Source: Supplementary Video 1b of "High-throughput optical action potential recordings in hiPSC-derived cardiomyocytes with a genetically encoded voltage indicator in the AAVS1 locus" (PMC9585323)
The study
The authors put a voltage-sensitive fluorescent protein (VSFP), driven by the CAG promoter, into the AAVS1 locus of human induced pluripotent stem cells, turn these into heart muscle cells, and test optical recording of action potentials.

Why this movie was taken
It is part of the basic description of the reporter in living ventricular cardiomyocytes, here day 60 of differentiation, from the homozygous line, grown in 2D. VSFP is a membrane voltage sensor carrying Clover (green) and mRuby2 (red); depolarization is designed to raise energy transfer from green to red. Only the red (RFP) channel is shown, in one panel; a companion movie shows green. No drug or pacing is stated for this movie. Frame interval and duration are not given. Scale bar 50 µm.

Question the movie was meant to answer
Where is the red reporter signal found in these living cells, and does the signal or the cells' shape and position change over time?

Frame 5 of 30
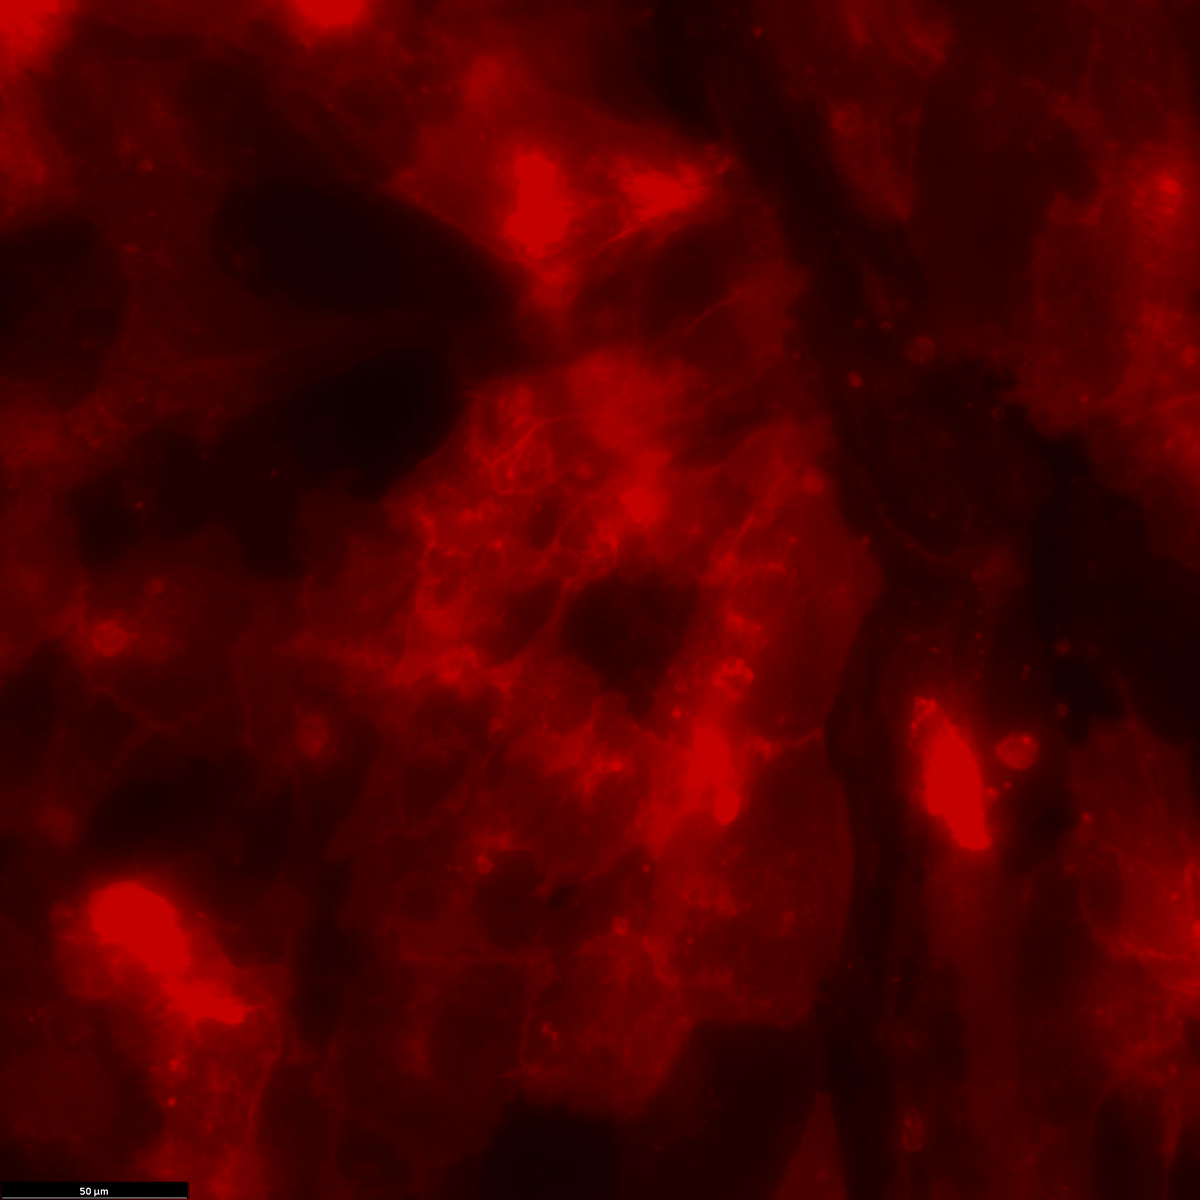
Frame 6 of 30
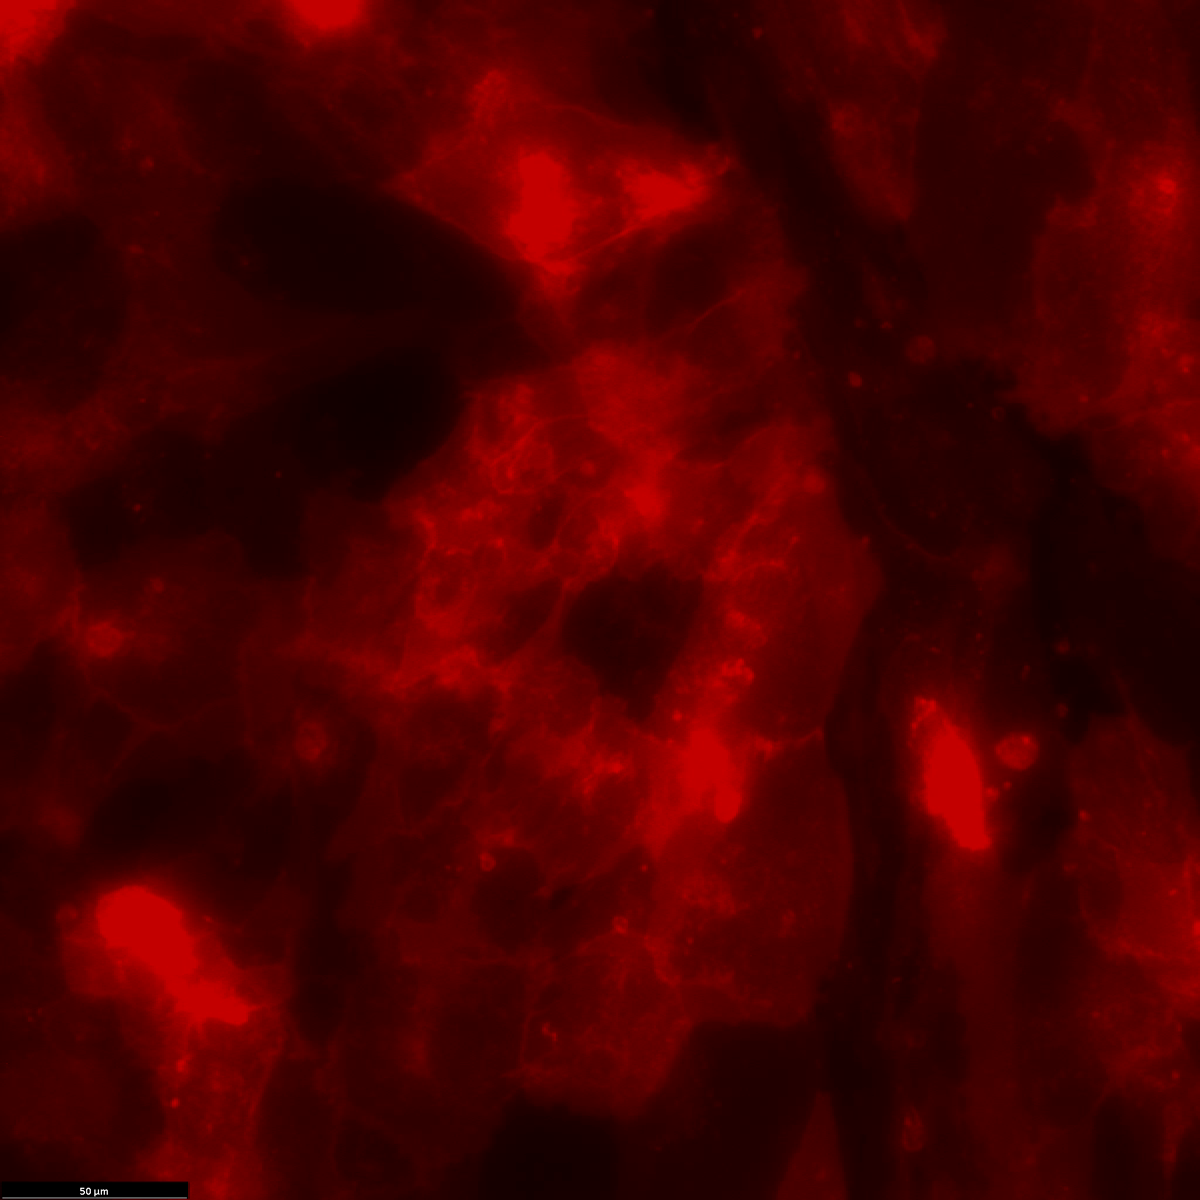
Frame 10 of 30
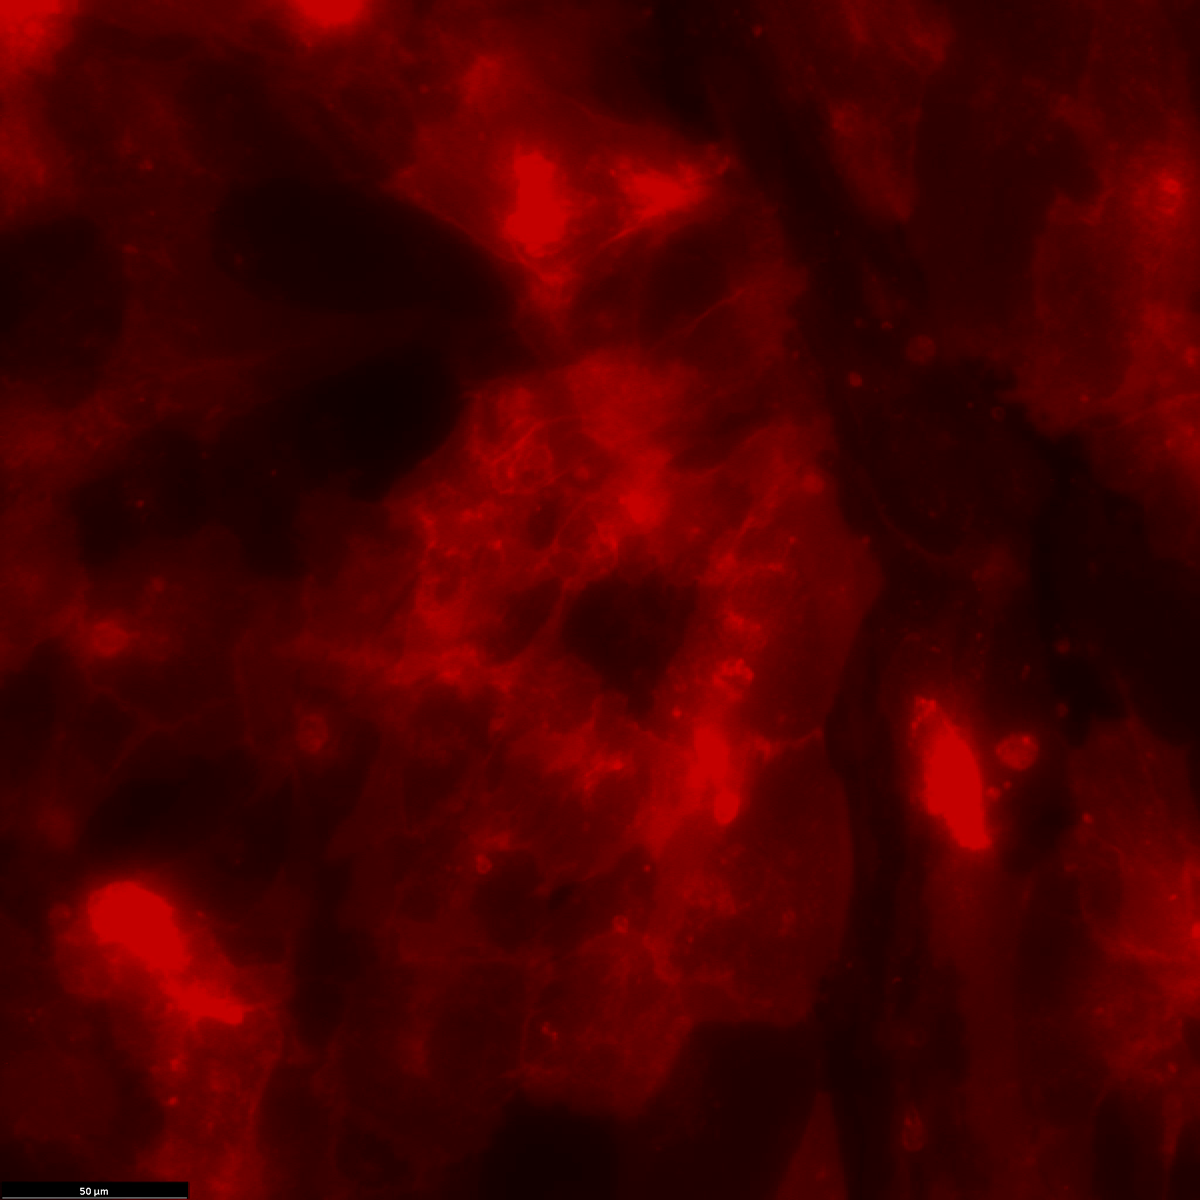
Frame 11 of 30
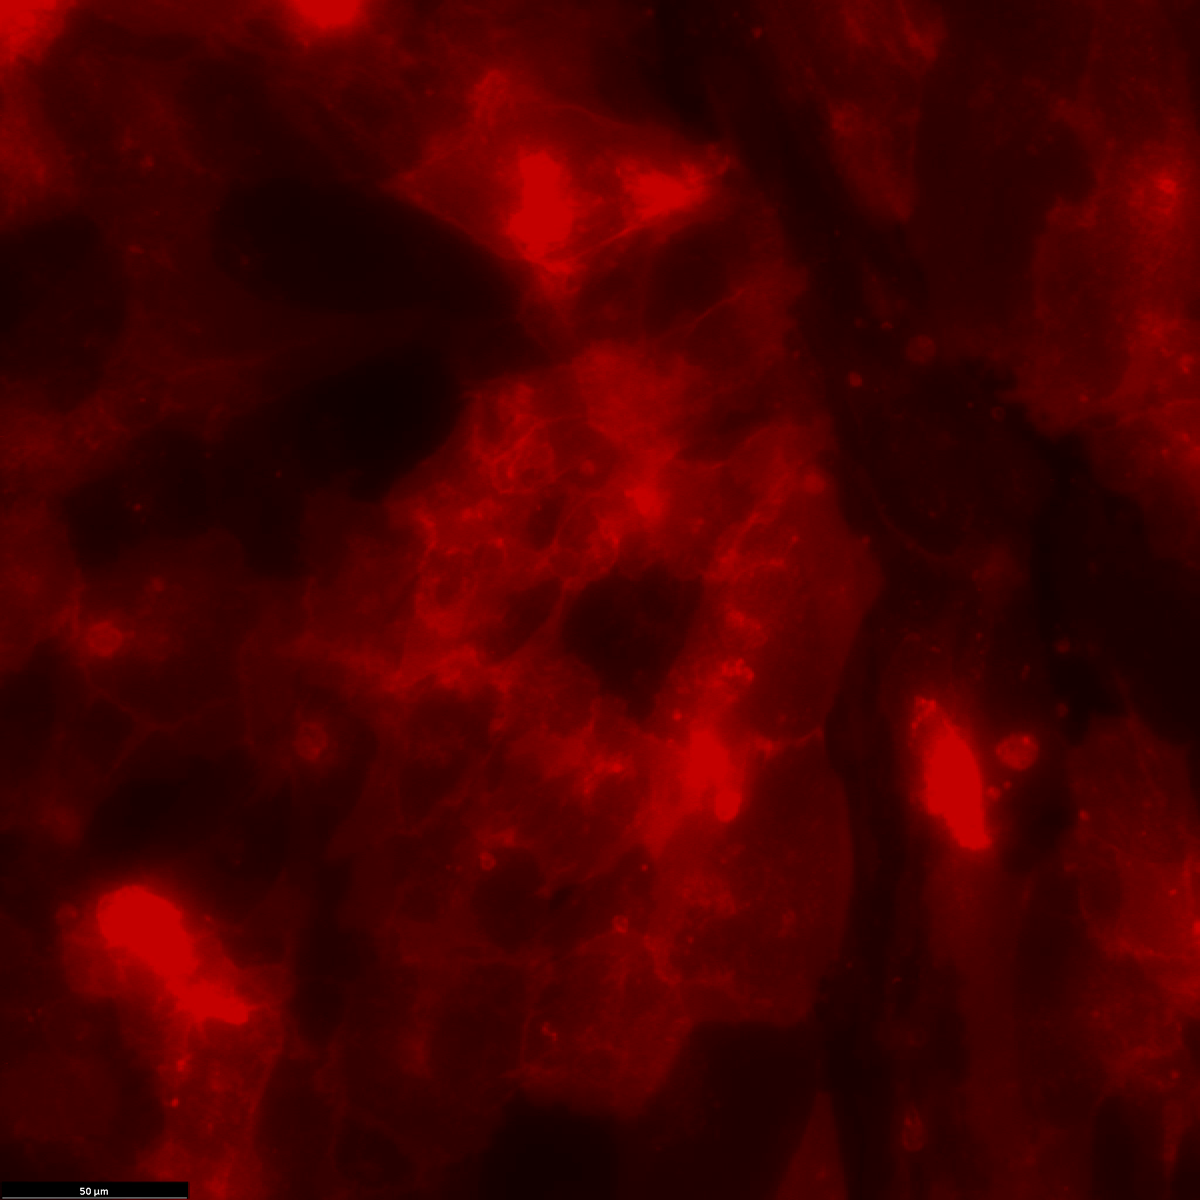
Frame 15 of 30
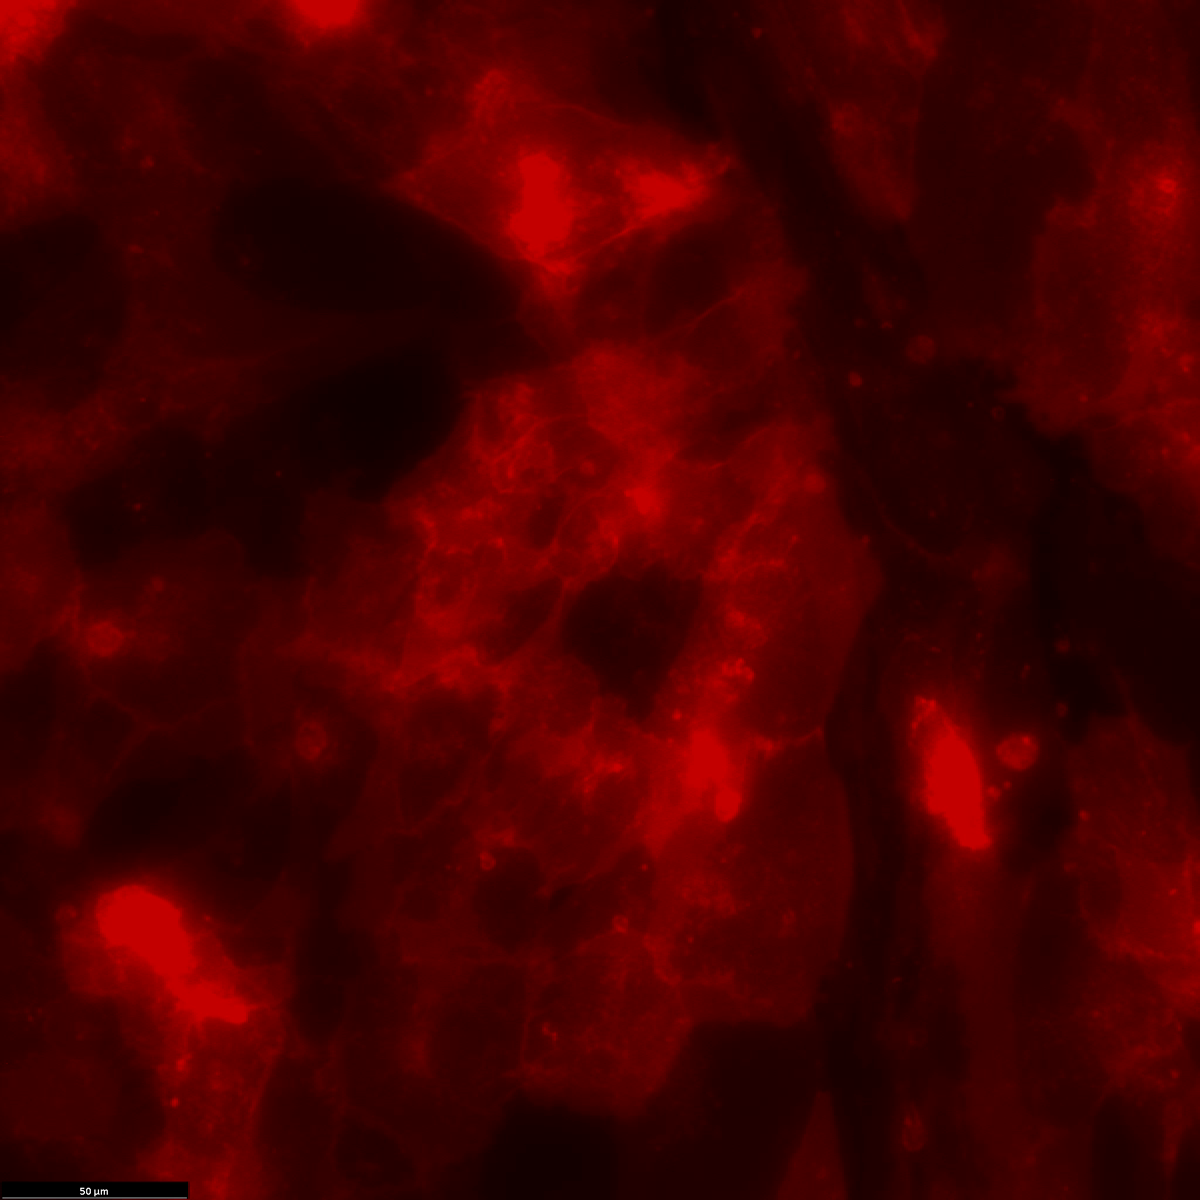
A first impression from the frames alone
A still strip separates two tissues that move in the same frames. The notes find both sides displaced in full-pull frames while the strip and compact cell stay within about 0.2 µm. A pull transmitted through the strip is therefore unlikely. Established knowledge: non-contracting cells, including fibroblast-like cells, can couple to cardiomyocytes through gap junctions. Inference: the strip may conduct without shortening, or the two sides may be joined outside the field. The notes also report that dim tissue in this strip darkens with the beat in the Clover movie, which favours depolarization without contraction, though scattered light from beating neighbours could contribute.

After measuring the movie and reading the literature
Still band between two heart-cell areas beating together
Two patches of beating human heart cells pull in the same frames while a band between them stays still, but the movie is too slow and its field too small to show whether any signal crosses the band.

What cannot be tested comes first. Whether the band conducts would need fast imaging, a gap-junction block, a cut and staining. The one check possible here, a red rise in the band matching its green fall, failed: the grey cell gives +0.02 ± 0.04% over ten red pull frames, against +0.31 ± 0.12% in the nearby sheet.

The observation itself holds. In 5 of 5 full-pull red frames and 6 of 6 green frames the tissue on both sides moves (centre about 0.5-1.5 µm, far right 0.3-0.9 µm), while band and compact-cell groups stay below about 0.2 µm in median, with single patches up to 0.4. It is one field of one culture in two channels. The tracker recovers artificial shifts placed in the band, and the band follows the slow drift. Codec freezing affects red frame 10 but not the other frames checked. Motion fades gradually, the quiet zone is broader than the dark strip, and a quarter of the patches elsewhere are also still.

A pull handed through the band is therefore unlikely. Conduction through it does not follow. Spontaneous beats in the paper are seconds apart and a pull comes about every third frame, so sampling is near one frame per second (inference), whereas a wave would cross this field in milliseconds. The band leaves the field at both ends and the culture is about 98% troponin-positive, so an ordinary muscle path around it is likeliest. The right side leads in 4 of 4 rising green frames and the centre relaxes last in three red frames, but three other partial or submaximal red frames show no clear difference.

The reported darkening is mixed. One grey elongated cell dims beyond the dark floor in 7 of 12 event frames, outside the range of 14 quiet frames, with the sheet's time course and a median motion of 0.15 µm or less. Its sharp edges and early dimming argue against glare and sideways motion. Against it stand the flat red signal, a comparison sheet that itself moves only 0.2-0.3 µm, and 54 of 661 patches outside the band with the same combination. The disc cell is no different from the dark gap, the thin dark cells respond weakly, and the compact cell is saturated. Depolarization is plausible; cell type is unknown.

The paper, with all figures and supplements opened, shows none of this. Synchrony across fibroblasts (PMC3123623) and voltage in scar cells (PMC4886689) are already published with real controls. What remains is an unstained, unproven example of a known kind.

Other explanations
1. A continuous conducting path through the strip (about 20%). For: 1 grey cell and an upper-right dim cell (-1.7 to -3.9%) dim with the beat. Against: no red rise in the grey cell; it adjoins the right tissue and a 15-20 µm line of dark cells with little or no signal lies between it and the centre; the centre, nearest the strip, pulls last in the clearest partial frames, which is weak evidence because load and kinetics also set timing.
2. Path around the strip, in or out of the field (about 75%). For: only 320 µm is seen, the strip runs off at top and bottom, 98.2% of the line's cells are cTNT-positive. Against: no bridge seen.
3. Mechanical coupling across the strip (about 3%). Against: motion at tracking error; glass-bottom dish.
4. Coinciding pacemakers (about 2%). Against: 1:1 in two movies.
5. Glare, background or exposure change: likely for disc cell and gaps (about 70%); for the grey cell about 15%.
6. Green-only intensity change in the grey cell from defocus or motion of overlying cells (about 20%). For: flat red. Against: early dimming and sheet-like time course.
7. If the grey cell depolarizes, it is a cardiomyocyte that is anchored, weak or out of focus rather than a fibroblast (about 75%). For: sheet-sized green signal, high purity, variable reporter level among cTNT+ cells (Fig. 1B).

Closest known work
Nearest opened: PMC3123623 (passages): two cardiomyocyte groups joined by fibroblasts synchronize. Same: two beating parts with other cells between. Differs: there the bridge is the only path, cells are identified and beat times resolved. Left as new here: only an unstained example in a human reporter culture.
PMC4886689 (passages): cells in mouse ventricular scar follow myocyte action potentials through Cx43. Same: voltage in tissue taken as non-contracting. Differs: whole heart, blebbistatin, electrodes, knock-out.
Not opened (openings only): PMC7113375, PMC5081362, PMC12909674, PMC10920281, PMC10480244 (myofibroblast-myocyte coupling, the last with hiPSC-cardiomyocytes), PMC8467050 (cites optogenetic proof that fibroblasts depolarize with myocytes), PMC6754438 (voltage, calcium and contraction together).

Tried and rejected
Codec freezing as the cause of stillness (5% frozen blocks gives the same result). Untrackable texture (injected shifts recovered). Drift (shared by all regions). Order of voltage arrival from brightness (all regions already dim in the earliest frames). Fine-structure gain as a glare-free voltage measure (motion blur lowers it by up to 45%). Uniqueness of dimming without motion to the band (rejected: 54 of 661 patches outside). Red confirmation in the grey cell (failed). First scripts failed on software errors.

